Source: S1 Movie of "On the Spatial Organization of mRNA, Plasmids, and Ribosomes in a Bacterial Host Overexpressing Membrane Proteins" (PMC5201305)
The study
The authors use fluorescence imaging of single cells of the bacterium Lactococcus lactis to follow mRNAs made from nisin-inducible plasmids, comparing transcripts that code for membrane proteins with transcripts that code for cytoplasmic proteins.

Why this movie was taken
It is part of the live-cell imaging of mRNA. The cells overexpress bcaP mRNA, which codes for the bacterium's own amino acid transporter BcaP, a membrane protein. The transcript carries 12 MS2 binding sites, which are bound by MS2 coat protein fused to GFP, so GFP signal reports the tagged mRNA; unbound MS2-GFP may add diffuse signal. Live cells were imaged by widefield microscopy on agarose pads. The panels are not labelled, but the left appears to be phase contrast (cells dark) and the right the GFP fluorescence of the same field (bright on black). The printed clock runs from 0 to 58 s over 30 frames, about 2 s apart. Scale bar 2 µm.

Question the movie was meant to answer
Where in the cells is the tagged bcaP mRNA, and how, if at all, does its signal move over about a minute?

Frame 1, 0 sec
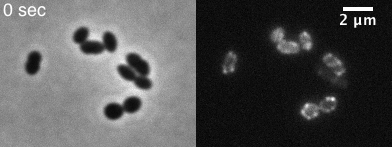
*Lactococcus lactis* is a small ovoid bacterium that divides into pairs and short chains. Several cells here touch in that way, and a few have a waist where a septum is probably forming. These cells carry a nisin-inducible plasmid that makes them overproduce mRNA for BcaP, an amino acid transporter that must end up in the membrane. In bacteria, ribosomes can start translating a transcript while it is still being made, and ribosomes making membrane proteins are generally delivered to the Sec translocon, which could tether the mRNA at the membrane. MS2-GFP bound to the transcript's 12 sites shows where that mRNA lies, and the next minute will test whether it stays put or wanders.

At the start, some cells already hold much of the tagged mRNA near their periphery. In the lower pair and the isolated cell, MS2-GFP forms an uneven rim of spots around a dimmer interior; in one of the pair the core has little more than half the rim's brightness. The nucleoid probably fills that interior, so the rim could reflect membrane tethering, exclusion from packed DNA, or both; widefield blur cannot separate them. The trio is just as bright but shows no clear rim: its cells are spotted or filled to the centre, so the peripheral pattern is not universal. Two adjoining cells beside a bright, constricted neighbour are much dimmer, probably because they hold less MS2-GFP or less transcript.

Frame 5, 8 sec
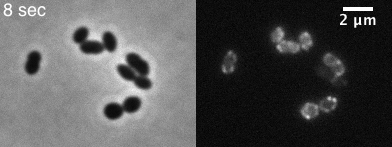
The bcaP mRNA is not frozen: some transcripts hold their place while others shift within seconds. In one cell of the lower pair, two bright MS2-GFP foci remain side by side at the edge away from its partner throughout. They move slightly apart, from about 0.33 to 0.41 µm by 6 s, close again to about 0.35 µm, and end up equal in brightness. The partner cell loses the distinct foci on its upper flank within about 4 s yet keeps its rim, while a spot at its lower edge brightens. In the horizontal cell of the trio, a focus stands out at one end by 6 s and lies about 0.4 µm further along that edge at 8 s, if it is the same one.

A freely diffusing mRNA could probably cross a cell this small within seconds, as tracking in *Bacillus subtilis* suggests (PMC8637298), so the lasting foci suggest restraint, perhaps by ribosomes docked at translocons or by crowding beside the nucleoid. The fading foci could be dispersing mRNA clusters or transcripts moving around the curved surface out of focus. The cells themselves do not visibly change shape, so their growth does not explain the shifts.

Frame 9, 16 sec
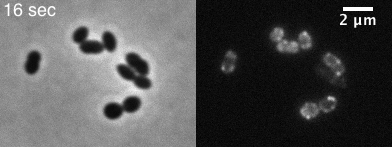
The bcaP mRNA keeps moving locally, and its lasting foci stay on the periphery. In the lower pair, the two MS2-GFP foci that had sat side by side stay separate until about 12 s, then draw together and blur into one short, bright band on the same stretch of edge by 16 s. They had been only 0.3 to 0.4 µm apart, near the resolution limit, so the band need not mean the mRNAs have joined. Such short, slow drift would fit transcripts loaded with ribosomes and docked at translocons, which can slide within the fluid membrane, though crowding beside the nucleoid could also slow them.

Restraint is not limited to that cell. The constricted cell keeps one focus at its waist and another near one end throughout, both varying in brightness. In the isolated cell, one of two foci near the same pole has crept about 0.2 µm up the flank since the start while the other holds its place, so the cell itself has not moved. By contrast, the end focus in the trio's horizontal cell lasts to about 12 s, then loses its prominence by 16 s, perhaps by dispersing or moving out of focus.

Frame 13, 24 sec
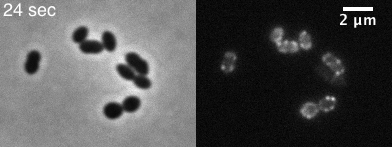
The bcaP transcripts in the lower pair come apart again, so the short band was two foci passing close to each other rather than a lasting merger. From 16 to 22 s the MS2-GFP signal stays a lumpy band, then by 24 s it resolves into two spots roughly 0.35 µm apart on the same stretch of edge. Approach followed by separation, without leaving that stretch, looks like random motion within a small zone. Docked ribosomes sliding in the membrane would produce this, but so would mRNA crowded between nucleoid and envelope.

The constricted cell supports the same restraint: its waist and end foci have now held for 24 s. Elsewhere the mRNA is more changeable. In the trio's horizontal cell, a focus brightens near the other end at about 20 s and weakens slightly by 24 s, while signal gathers at 22 to 24 s where this cell touches its rounder neighbour, at the opposite end. Blur hides which cell owns that patch, so it is not evidence of mRNA crossing between them.

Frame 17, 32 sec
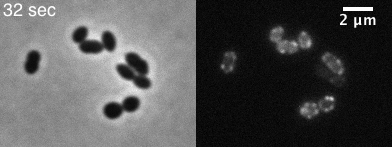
The bcaP transcripts in the lower pair repeat their cycle: the two MS2-GFP foci stay apart to 26 s, run together into a short band at 28 to 30 s, and begin to separate again by 32 s. A second approach and parting on the same stretch of edge strengthens the case for random jostling in a small zone, although tethering and crowding remain equally possible. The partner cell loses its lower-edge spot from 26 s, and its interior is by now almost as bright as its rim.

Other transcripts travel further, but along the envelope. The constricted cell's end focus weakens and slides roughly 0.2 µm from one shoulder of the pole to its tip, while its waist focus stays put and dims by about 15% after 26 s, more abruptly than gradual photobleaching would allow. In the isolated cell, the creeping focus reaches about 0.4 µm from its starting place by 28 s and then stops. Sliding around the curved edge would fit transcripts docked in the fluid membrane, though a gap between nucleoid and envelope would guide them the same way.

In the trio, the signal at the contact fades, while a focus at the horizontal cell's lower edge stands out at 28 s and weakens by 32 s. mRNA is thus redistributing locally.

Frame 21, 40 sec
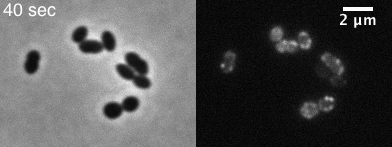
The bcaP transcripts in the lower pair complete a third approach and parting: the two MS2-GFP foci run together by 34 s, remain a band to 38 s, and partly separate by 40 s on the same stretch of edge. Such long confinement fits restrained random motion better than directed transport. Their cell's outline has meanwhile shrunk by roughly a tenth since the start, mostly in length, while the other cells keep their size. It is probably tipping toward its end or losing volume, so small changes in focus spacing here may partly reflect the cell turning.

The constricted cell's waist focus brightens briefly in its old place, peaking at 40 s, which points toward movement in depth or regathering of a cluster rather than plain decay. Its end focus crosses the pole tip and spreads along the far shoulder.

In the trio, the horizontal cell's lower-edge focus fades, while one at its other end peaks at 34 s and then spreads. The neighbour beside that end gathers a strong focus on its outer flank at 34 to 38 s and shows a clearer rim around a dim interior. The rounder neighbour at the opposite end remains filled to its centre, as it was at the start, so peripheral enrichment is not visible in every cell.

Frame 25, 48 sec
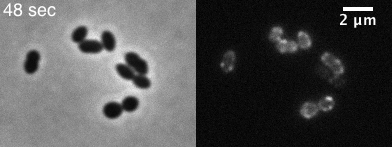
The bcaP transcripts in the lower pair make a fourth approach within the same small zone: the two MS2-GFP foci are clearly separate at 44 s, still distinguishable at 46 s, and run together into one bright spot by 48 s. With nearly 50 s on one stretch of edge, they behave as restrained rather than freely diffusing mRNA, but whether translocon docking or nucleoid crowding holds them remains open. Their cell continues to shrink slightly in outline, and two spots on its lower edge brighten.

The constricted cell's waist focus drops back at 42 s and stays dimmer, so its recovery at 40 s was brief. Its end signal lies along the far shoulder of the pole as an arc at 42 to 46 s, nearly 0.4 µm across the cap from where it began, and the opposite pole brightens.

The trio's mRNA is less settled. The horizontal cell's focus beside the neighbour with the dim interior is sharp at 42 s and lost by 44 s, while another holds on its upper edge from 42 s on. That neighbour's rim rearranges: a focus at its outer end peaks at 44 s and then weakens. The rounder cell at the opposite end stays filled, a little patchier by 48 s.

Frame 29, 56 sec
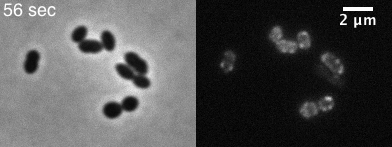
The bcaP transcripts stay restrained in some places and loosen in others up to the end of this stretch. In the lower pair, the single bright MS2-GFP spot stretches into a two-lobed band by 50 s, stays lobed to 54 s and gathers again by 56 s on the same stretch of edge. After nearly a minute there, these mRNAs show confined jostling with almost no net travel, although their cell's outline is now about an eighth smaller than at the start. The constricted cell's waist focus stays in place and slowly loses prominence, while signal at both its ends brightens; mRNA may be gathering there or coming into focus.

The trio's horizontal cell keeps its upper-edge focus to 52 s, loses it by 54 s and is almost evenly filled by 56 s. Its transcripts may have dispersed or moved to the upper or lower membrane, while unbound MS2-GFP may add haze.

Overall, the tagged mRNA favours the periphery in about half of the bright cells and rearranges locally within seconds. That fits co-translational docking at translocons, but does not prove it: nucleoid exclusion could look similar, and separating the two would need blocked translation or matched cells carrying a cytoplasmic-protein mRNA.

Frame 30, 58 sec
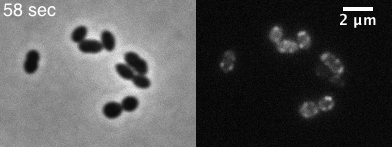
The bcaP transcripts end the minute as they spent it, reshuffling locally, with the lasting foci still at the cell edge. In the lower pair, the MS2-GFP foci remain a short bright band on the same stretch of edge. The constricted cell keeps bright signal at both ends, while its waist focus is now the faintest of the three.

The clearest change is in the trio cell with the dim interior: signal at its outer end strengthens into a short arc, while the focus beside the horizontal cell stays put. A focus on the horizontal cell's upper edge also strengthens, and one appears at the outer end of the rounder neighbour. Transcripts sliding along the membrane or coming into focus could do this within 2 s; new synthesis is less likely, since making a transcript and then coating it with MS2-GFP should take longer. A single interval cannot show whether these changes last. The horizontal cell remains patchily filled, so not every cell shows a clear rim.

Restrained mRNA at the periphery is thus clear in the isolated and constricted cells and in one of the lower pair, with its cause unresolved here.

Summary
*Lactococcus lactis* cells overproducing mRNA for the transporter BcaP held much of that mRNA near the periphery in about half of the bright cells. Ribosomes making a membrane protein are generally delivered to Sec translocons, which could tether the transcript; packed nucleoid DNA could also push it outward. At 0 s, MS2-GFP marked uneven rims of foci around dimmer interiors in the lower pair and the isolated cell, while the equally bright trio was spotted or filled.

Over the minute the transcripts reshuffled locally. In one cell of the lower pair, two foci on the edge away from its partner drew together by 16 s, parted by 24 s, and repeated this until 58 s without leaving that stretch. Other foci slid along the envelope: one in the isolated cell crept about 0.4 µm up the flank by 28 s and then stopped, and the constricted cell's end signal crossed nearly 0.4 µm of the pole cap by 44 s and came partly back. The constricted cell's waist focus stayed in place, brightened briefly at 40 s and otherwise faded slowly. The trio was more changeable, its foci appearing and fading within seconds. Outlines held steady except in the lower-pair cell with the two foci, which shrank by roughly an eighth after about 16 s, probably by tipping or losing volume. All bright cells dimmed smoothly by about a fifth to a third, as photobleaching would do.

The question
Tagged bcaP mRNA lies at the cell periphery as foci and arcs in several cells, and moves locally or slides along the edge by a few tenths of a micrometre. The movie answers this partly. The location is clearest at 0, 32 and 58 s in the isolated cell and in one of the lower pair; the other pair cell's rim fades into a filled pattern by about 30 s, and the trio's horizontal and rounder cells never show a steady rim. Restrained motion is best shown by the lower pair's foci at 16, 24, 32 and 48 s.

Two companion movies help. The isolated cell carrying mRNA for CodY, a cytoplasmic regulator, has similar brightness but is filled to its centre with patches that change between frames, which fits a transcript-specific rim. Brighter codY cells nevertheless show dim holes, as nucleoid exclusion would give, and the trio here looks similar. In another movie, without added inducer, bcaP foci largely vanish within about an hour and leave an even glow, so they behave like transcript rather than fixed MS2-GFP aggregates.

Other work disagrees on the general rule: in *E. coli*, inner-membrane-protein mRNAs are enriched at the membrane through co-translational insertion (PMC4874777), whereas tracking in *B. subtilis* found no strong bias (PMC8637298). Single-plane widefield images cannot separate sideways movement from movement in depth, and neighbouring foci blur together. With so few cells and translation left running, membrane docking is not shown to cause the pattern.

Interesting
1. Two touching cells stay dim beside a bright constricted cell throughout. They may have lost plasmid or responded weakly to nisin; the difference is certain, the cause is not. A constitutive plasmid-borne reporter, plus FISH for bcaP mRNA independent of MS2-GFP, would separate these.

2. Foci in the isolated, constricted and one lower-pair cell last for tens of seconds and either jostle in place or slide along the edge, while foci in the trio come and go. Some transcripts may be docked by several ribosomes and others loosely held. I am moderately confident of the difference, but it rests on few cells, and the isolated cell's single track does not exclude a random walk. Tracking in three dimensions, with and without puromycin to release ribosomes, would test it.

3. The constricted cell keeps signal at its waist, and the horizontal cell's signal splits into two masses at times, as at 34 and 48 s, then fills in again. Transcripts may occupy space between separating nucleoids, or new septal membrane. Confidence is low, because the horizontal cell's split is brief and it has no visible waist. Imaging a DNA stain and a membrane dye alongside MS2-GFP would distinguish them.

